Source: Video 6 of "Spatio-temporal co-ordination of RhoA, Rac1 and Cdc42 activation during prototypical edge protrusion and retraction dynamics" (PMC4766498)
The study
The authors use a programmable microfluidic chip to give cells timed pulses of a growth factor (PDGF) or a Rho kinase inhibitor, and image the activity of RhoA, Rac1 or Cdc42 together with F-actin.

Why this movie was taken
It is the Rac1 recording of the PDGF series. A REF52 rat embryonic fibroblast, seeded about 1 h earlier on fibronectin in low-serum medium, expresses the Rac1-2G FRET biosensor and Lifeact-mCherry (F-actin). Epifluorescence. Left panel: colour-coded emission ratio, reporting Rac1 activity (displayed range 1 to 1.19; no colour bar is visible, but warm colours normally mean a higher ratio). Right panel: F-actin in inverted black and white, so darker means more signal. The protocol is about 30 min before, 30 min with PDGF (40 ng/ml) and 30 min after washout; a red bar marks the pulse. Frames are about 2 min apart; the clock is hours:minutes, 00:00 to 01:28. Scale bar 10 µm.

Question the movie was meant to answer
Do the level and location of Rac1 activity, the actin network and the cell edge change when PDGF is added and removed, and if so when and where?

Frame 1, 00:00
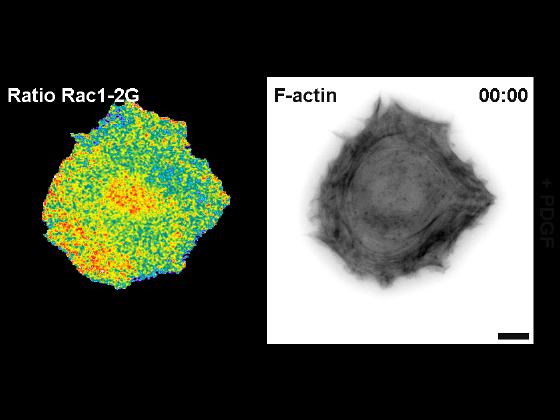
This REF52 fibroblast is resting in low serum, still rounded about an hour after it began spreading on fibronectin, and it is not visibly polarised. Integrins hold its margin to the matrix, while actin bundles pulled by myosin II keep it under tension. In fibroblasts generally, PDGF activates its receptor tyrosine kinase, and PI3K and exchange factors then load Rac1 with GTP. Active Rac1 drives WAVE and Arp2/3 to build branched actin, which pushes out lamellipodia or dorsal ruffles, whereas RhoA and Rho kinase favour contractile bundles. The pulse will test whether Rac1 and the edge follow the growth factor on and off.

Before PDGF (its marker is unlit), contractile architecture dominates. Lifeact shows curved bundles encircling the cell centre, denser actin in the periphery, and fibres converging on one pointed corner. The margin bows inward between short spikes, probably retraction fibres or filopodia anchored at adhesions, and no broad lamellipodium is evident. Rac1 activity is patchy, somewhat higher along the margin away from the pointed corner and over the cell centre. The marginal patches may reflect basal integrin signalling left from spreading. The central signal is less certain, because cell thickness or biosensor distribution could bias the ratio there.

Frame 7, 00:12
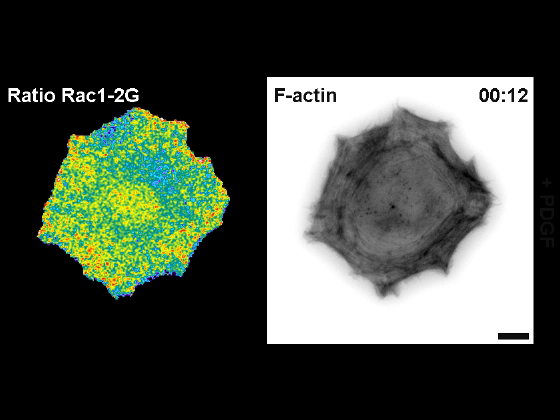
Still without PDGF, the fibroblast is reshaping its margin under its own tension. The many small spikes give way to fewer, sharper corners joined by inward-curving edges, and F-actin bundles line several of these arcs. This is the shape expected when myosin II pulls the cortex inward while integrin adhesions hold the corners, although neither is labelled here. The actin ring around the centre persists. Small actin puncta become more distinct inside it from about 00:06; they could be endocytic or podosome-like structures, but their identity is unknown.

Rac1 activity drifts down over the cell centre and the initially active margin, with brief patchy rises, including one at the pointed corner around 00:04 to 00:06 that has faded by 00:10. No broad lamellipodium follows, so these probably reflect local, short-lived adhesion signalling. The drift may be Rac1 settling as early spreading ends, though biosensor bleaching could also lower the ratio. The pre-stimulus baseline is therefore not flat, and a PDGF response must exceed it.

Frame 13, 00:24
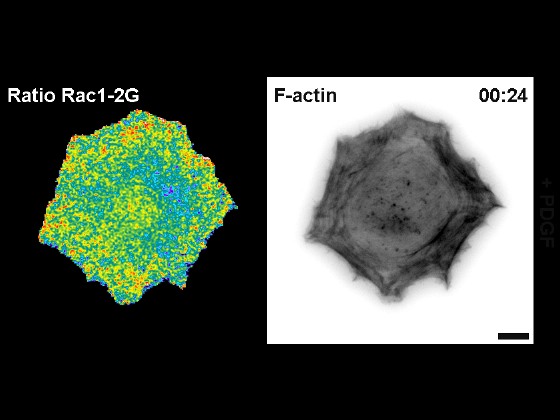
The fibroblast, still without PDGF, keeps its tensed polygonal form while its corners sharpen and its area creeps up by about 4%. The most pointed corner draws out by 2–3 µm into a sharp spike from about 00:18, with F-actin bundles converging on it and the edges beside it staying concave. The next corner beyond one bundled edge lengthens even more, by 3–4 µm, although Rac1 activity there stays low. Both spikes probably reflect myosin II pulling the edge inward between firm adhesions, perhaps with some filopodial growth, rather than lamellipodial advance.

Near the margin on the other side of the cell, a dense actin patch thins while the low Rac1 activity at the same site rises toward its surroundings. That would fit relaxation of a contractile zone and the known Rho–Rac antagonism, but local thinning of the cell could also alter the ratio. Elsewhere, Rac1 rises briefly at one corner around 00:16 to 00:18, then subsides, and the central signal keeps weakening.

Inside the actin ring, puncta multiply and gather to one side of the centre, so actin is assembling there without growth factor. Later puncta cannot simply be credited to PDGF.

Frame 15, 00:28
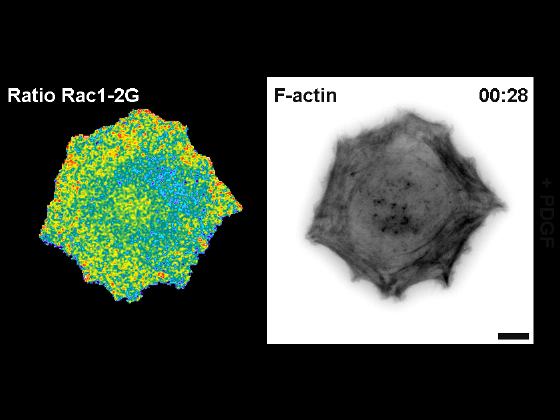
Just before the pulse (its marker is still unlit), the fibroblast's Rac1 activity becomes more regional. It rises at the pointed corner by 00:28, as the tip creeps outward by about a micrometre and its actin becomes more frayed. This could be a small Rac1-driven protrusion at an adhesion, where integrin signalling can recruit exchange factors, but one frame cannot show that it will last. Marginal patches on the neighbouring edge still shift from frame to frame.

Inward from that corner, a low-Rac1 zone broadens along the actin ring and the inner side of the dense bundles. Strong RhoA–myosin contractility there could suppress Rac1, although RhoA is not measured and thickness may contribute. Bundles also remain dense beside the concave edges, so tension still dominates the outline.

The central actin puncta become coarser and more clustered. The cell therefore enters stimulation with local Rac1 activity and actin turnover already under way, but no broad lamellipodium.

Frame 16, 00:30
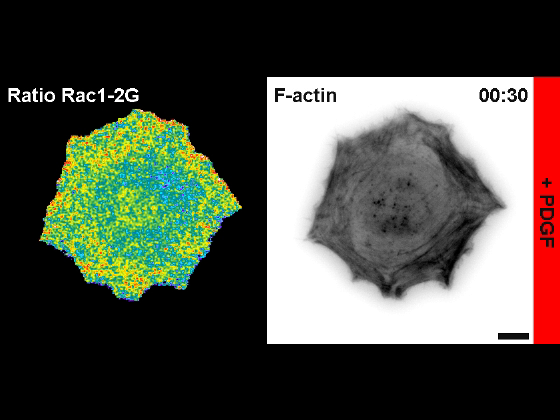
PDGF is now on (its marker is lit), but the fibroblast has had at most about two minutes to respond and still holds its tensed, bundle-rich shape. In fibroblasts generally, PDGF receptor and PI3K signalling can begin within a minute or so, whereas rebuilding the edge takes longer, and delivery through the chip may add delay.

The low-Rac1 zone inside the actin ring is weaker and smaller, and Rac1 rises modestly near the margin opposite the dense upper bundles. This could be the first, diffuse GTP loading of Rac1, but the change is close to the baseline flicker, so one frame cannot establish a response.

The pointed corner's frayed tip has tightened and drawn back slightly, so its earlier protrusion did not last. Bundles remain dense beside it, and no lamellipodium has formed. The central actin puncta look finer and less clumped, probably continuing their earlier turnover.

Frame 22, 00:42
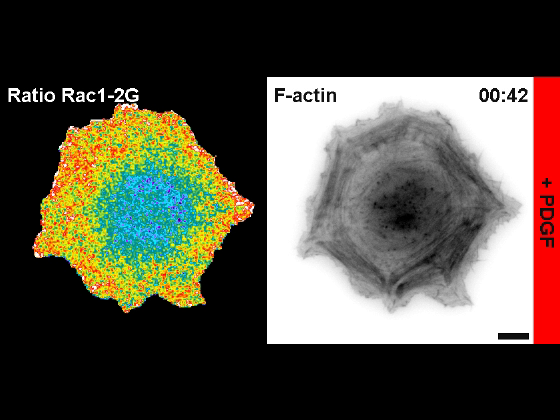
The fibroblast now responds clearly to PDGF: Rac1 activity rises around the periphery and the edge changes from tensed arcs to protrusion. Activity increases patchily by 00:34, then becomes strong and nearly continuous from 00:38 to 00:42, peaking at the margin. Bleaching cannot explain this rise, though ratios are less reliable in the thinnest rim. The weakened inner low-Rac1 zone at 00:30 had returned by 00:32, so it was probably flicker.

Small protrusions appear around 00:36, and by 00:40 thin, actin-poor lamellipodia extend beyond the old bundled border. The pointed corner broadens and advances about 4–5 µm, while a notch persists between two corners. Receptor–PI3K signalling probably activates Rac1 and then Arp2/3-driven assembly. The marginal bundles loosen but remain behind the new edge.

Over the centre, Rac1 activity falls as F-actin signal builds around the puncta. This could be inward-moving or dorsal actin, but central thickening could contribute to both signals.

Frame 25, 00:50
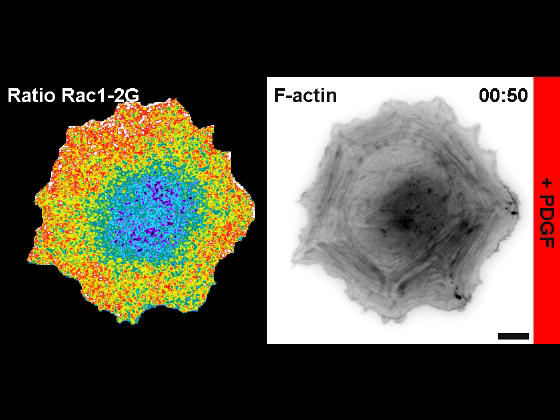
The PDGF-treated fibroblast converts its early protrusions into broad spreading, losing much of its tensed polygonal outline. The former pointed corner hardly advances further; its flanks push out instead, blunting it into a rounded lobe. The notched margin advances about 4 µm and becomes shallower. Thin, actin-poor lamella now separates the edge from the old bundles, which thin along the upper margin but stay dense inward from the blunted corner. Branched actin assembly is probably outpacing contraction there, without complete disassembly of the contractile scaffold.

Rac1 activity stays high across the wide periphery, strongest along the upper margin, so the response is sustained rather than a brief edge flash. Near the notch it dips at 00:48, then partly recovers.

Compact, dense actin clumps appear by 00:48 near two corners and lie closer to the edge at 00:50. They may be ruffles or folded edge, but lack a distinct Rac1 hotspot. Centrally, Rac1 falls further as diffuse F-actin condenses, where thickening remains a possible contributor.

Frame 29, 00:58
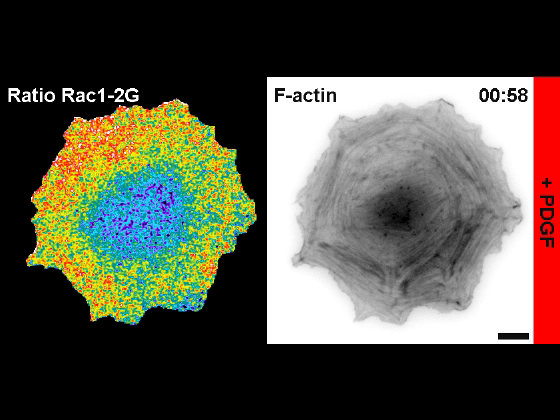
With PDGF still present, the fibroblast moves from rapid spreading to partial adaptation: peripheral Rac1 activity declines while all of the gained area is kept and even grows by another 3–4%. The decline is uneven, clearest around the former pointed corner and beside the notch, where a low patch persists from about 00:54; the margin on the opposite side stays most active. Bleaching alone would not produce this pattern. Receptor internalisation or Rac1 inactivation by GAPs may be damping the signal.

Edge advance is now small and local. One formerly bumpy margin straightens into a shallow concave arc between two corners, and bundles remain dense behind several others, so contractility is probably regaining influence.

The compact actin clumps elongate by 00:52 and then largely disperse, while smaller ones appear at another corner around 00:54 and fade. Such brief lifetimes favour ruffles or edge folds over stable adhesions. Centrally, F-actin condenses into a smaller dense core, which also shifts away from the former pointed corner, while the low-ratio region broadens. The two therefore no longer match closely, and thickening alone is a less complete explanation.

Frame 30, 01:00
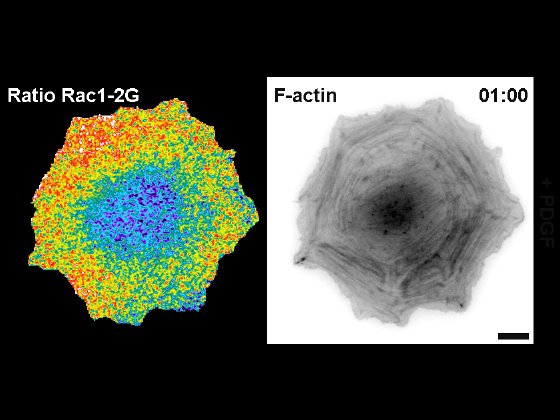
The fibroblast has just lost its PDGF supply (the marker is off), but it remains spread, with Rac1 still active around much of the periphery. At most about two minutes have passed, so little can be credited to washout: ligand may linger in the chip, and bound or internalised receptors can keep signalling.

The former pointed corner, where bundles converge, pushes out by about 1 µm and fills into a smooth lobe. Its dense actin folds give way to a thin actin line along the edge, as if a ruffle had flattened into lamellipodium. Yet Rac1 activity falls patchily at this tip, so protrusion may be running on actin machinery already assembled, although the ratio is least reliable in such thin lamella. The low-Rac1 patch beside the notch persists, and the most active margin stays high, continuing the uneven decline begun under PDGF.

Compact actin clumps strengthen at two other corners where fainter ones had already been present, so they are probably recurring edge folds. The bundles and central actin core barely change.

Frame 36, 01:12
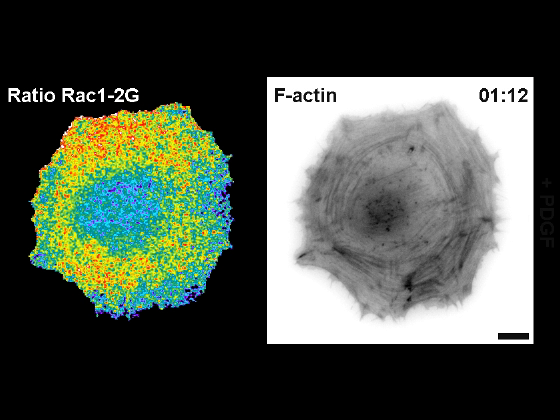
The fibroblast now reverses part of its PDGF response: Rac1 activity collapses along much of the margin and the edge retracts, taking back about 7% of the cell's area. Little changes until 01:04, then Rac1 falls around 01:06 on the flank of the former pointed corner. By 01:12 a low-activity belt lines that flank and the notched margin, while the opposite margin, although weaker, stays active. This lag probably covers ligand washout, receptor shut-off and GTP hydrolysis by GAPs.

The lobe that filled at the former pointed corner at 01:00 sharpens, then withdraws by about 8 µm, fastest after 01:06. Smooth lamella gives way to short spikes, probably retraction fibres held at adhesions. Branched actin support may be failing while myosin II pulls. A surge of RhoA need not be involved: in the study's companion RhoA recording of another cell, the edge signal falls as that cell retracts after PDGF. The low Rac1 ratio is less reliable in the ragged rim, but the drop also extends inward.

Dense actin clumps form inward of two corners from about 01:08, probably collapsing bundles or folds, and an arc-shaped actin ring becomes distinct around the centre. The central actin core shrinks and sits further from the retracting corner, as its low Rac1 ratio partly recovers, so local thickness may link the two after all.

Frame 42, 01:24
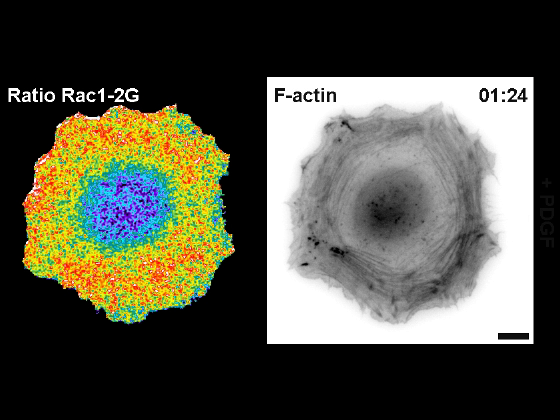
The fibroblast enters a second spreading phase without PDGF: Rac1 activity rebounds and most of the margin re-extends, so the collapse at 01:12 was a transient dip rather than a lasting return to baseline. The low belt persists, and area falls to a minimum at 01:16. Rac1 then jumps at 01:18, before area is regained, which fits reports that Rac1 rises ahead of protrusion (PMC8942371). The dip at 01:20 reaches the cell centre as well, so part of it may be measurement noise. By 01:24 Rac1 is high around most of the periphery, with the flank of the former pointed corner recovering last. Residual ligand, recycled receptors or integrin signalling could sustain this, as could Rho–Rac feedback, which can drive oscillating protrusion and retraction (PMC7380942).

Spiky edges fill into scalloped lamella. The gains, about 2–3 µm, lie at the corner and flank opposite the former pointed corner, while that corner's own flank withdraws by about 2 µm more. The cell is thus spreading on one side as it retracts on the other. Bundles across the notched side realign into a circumferential ring, and the dense clump there disperses. New compact clumps appear at the advancing corner from 01:20 and farther along that side by 01:22, probably ruffles or folds.

Centrally, Rac1 falls again as F-actin accumulates, as during PDGF; central thickening could contribute to both.

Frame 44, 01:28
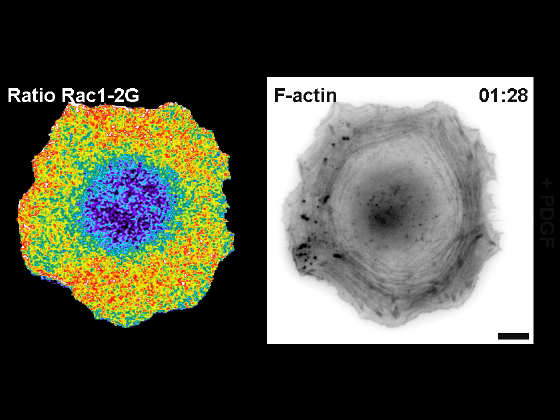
The fibroblast ends the recording still in its second spreading phase, so about half an hour without PDGF has not returned it to its tensed, low-Rac1 starting state; its area now slightly exceeds that at washout. Its margin advances by about 1–3 µm around the side opposite the former pointed corner, and pale lamella smooths the notched edge. Branched actin assembly is probably still outpacing contraction there; the flank of the former pointed corner stays scalloped and recovers only about 1 µm. Circumferential bundles remain, so spreading coexists with the contractile ring.

Rac1 activity stays high around most of the periphery, but behind the advancing side it slips while remaining high at the edge itself. This may be renewed local inactivation, though two frames cannot establish a new cycle.

On that advancing side, compact actin clumps break into rounder puncta that rearrange between frames and gather at its most prominent corner. They now look less like simple folds; podosome-like or endocytic actin is possible. Centrally, the low-ratio region deepens and broadens although F-actin there fades slightly. Thickness remains a possible contributor, but local F-actin density no longer tracks the ratio.

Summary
This fibroblast balances Rac1-driven, probably Arp2/3-dependent protrusion against contractile actin bundles held at adhesions. From 00:00 to 00:28 contraction dominated: the margin became concave arcs between sharp corners, area grew by only about 6%, and Rac1 was patchy and drifting down. PDGF appeared at 00:30. Peripheral Rac1 rose patchily by 00:34 and strongly by 00:38–00:42, while actin-poor lamella extended beyond the old bundles and broad spreading followed to 00:50. Still in PDGF, Rac1 fell unevenly by 00:58, yet no area was lost; by 01:00 the cell covered about 45% more than at 00:28.

PDGF was off at 01:00. From about 01:06 Rac1 collapsed along the flank of the original pointed corner and the notched margin, and that corner withdrew by about 8 µm by 01:12. Area reached its minimum, about 9% below its value at washout, at 01:16. Rac1 rebounded from 01:18, and the opposite side advanced as bundles reorganised into a circumferential ring. The final area slightly exceeded that at 01:00.

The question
The movie answers partly. The addition response is clear for this cell: 00:28 against 00:42 and 00:50 shows Rac1 rising around the periphery, lamella extending and marginal bundles thinning, after a lag of several minutes. The companion RhoA and Cdc42 cells also spread under PDGF, so the response is not peculiar to this cell. The removal response is mixed. Retraction and Rac1 loss at 01:06–01:12 fit washout, and both companion cells also shrank after it, by roughly 15–25%. They stayed smaller to the end of their recordings, although the RhoA cell re-extended briefly. Here the decline in Rac1 began during PDGF, retraction was local, and by 01:28 Rac1 and area were high again. Without a mock-pulse control, continuing spreading cannot be excluded as a contributor. Bleaching, thickness and thin-edge noise limit comparison of ratios, especially over the centre.

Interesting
1. Rac1 and protrusion rebounded without PDGF (01:18–01:28). This could reflect persistent receptor signalling, integrin signalling or Rho–Rac feedback, which can oscillate in other cells (PMC7380942). The rebound is clear, apart from a frame-to-frame swing at 01:20 that may be partly noise; its cause is unknown. Test with a PDGF receptor inhibitor added at washout, longer recordings and mock pulses.

2. The cell may be breaking symmetry. Under PDGF, by 00:58, Rac1 became higher on the side opposite the original pointed corner, and the central actin core shifted toward that side, by about 10 µm between 00:48 and 01:04, before the corner retracted. The opposite side later gained ground (01:28). This could be early polarisation, or chance adhesion failure. Confidence is moderate for the shift, low for polarity. Test with paxillin and RhoA imaging, and local Rac1 photoactivation.

3. Dense actin puncta gathered late on the advancing side, while the central low-Rac1 region ended deeper than at 00:28. The puncta could be podosome-like, endocytic or folded membrane. The central ratio also falls in the companion Cdc42 cell during PDGF and, more weakly, in another Rac1 cell before any drug, so cell shape or thickness is a strong alternative to Rac1 inactivation. Both patterns are clear; identities are uncertain. Test with cortactin, Tks5 and clathrin markers, confocal thickness maps and a Rac1-insensitive biosensor.

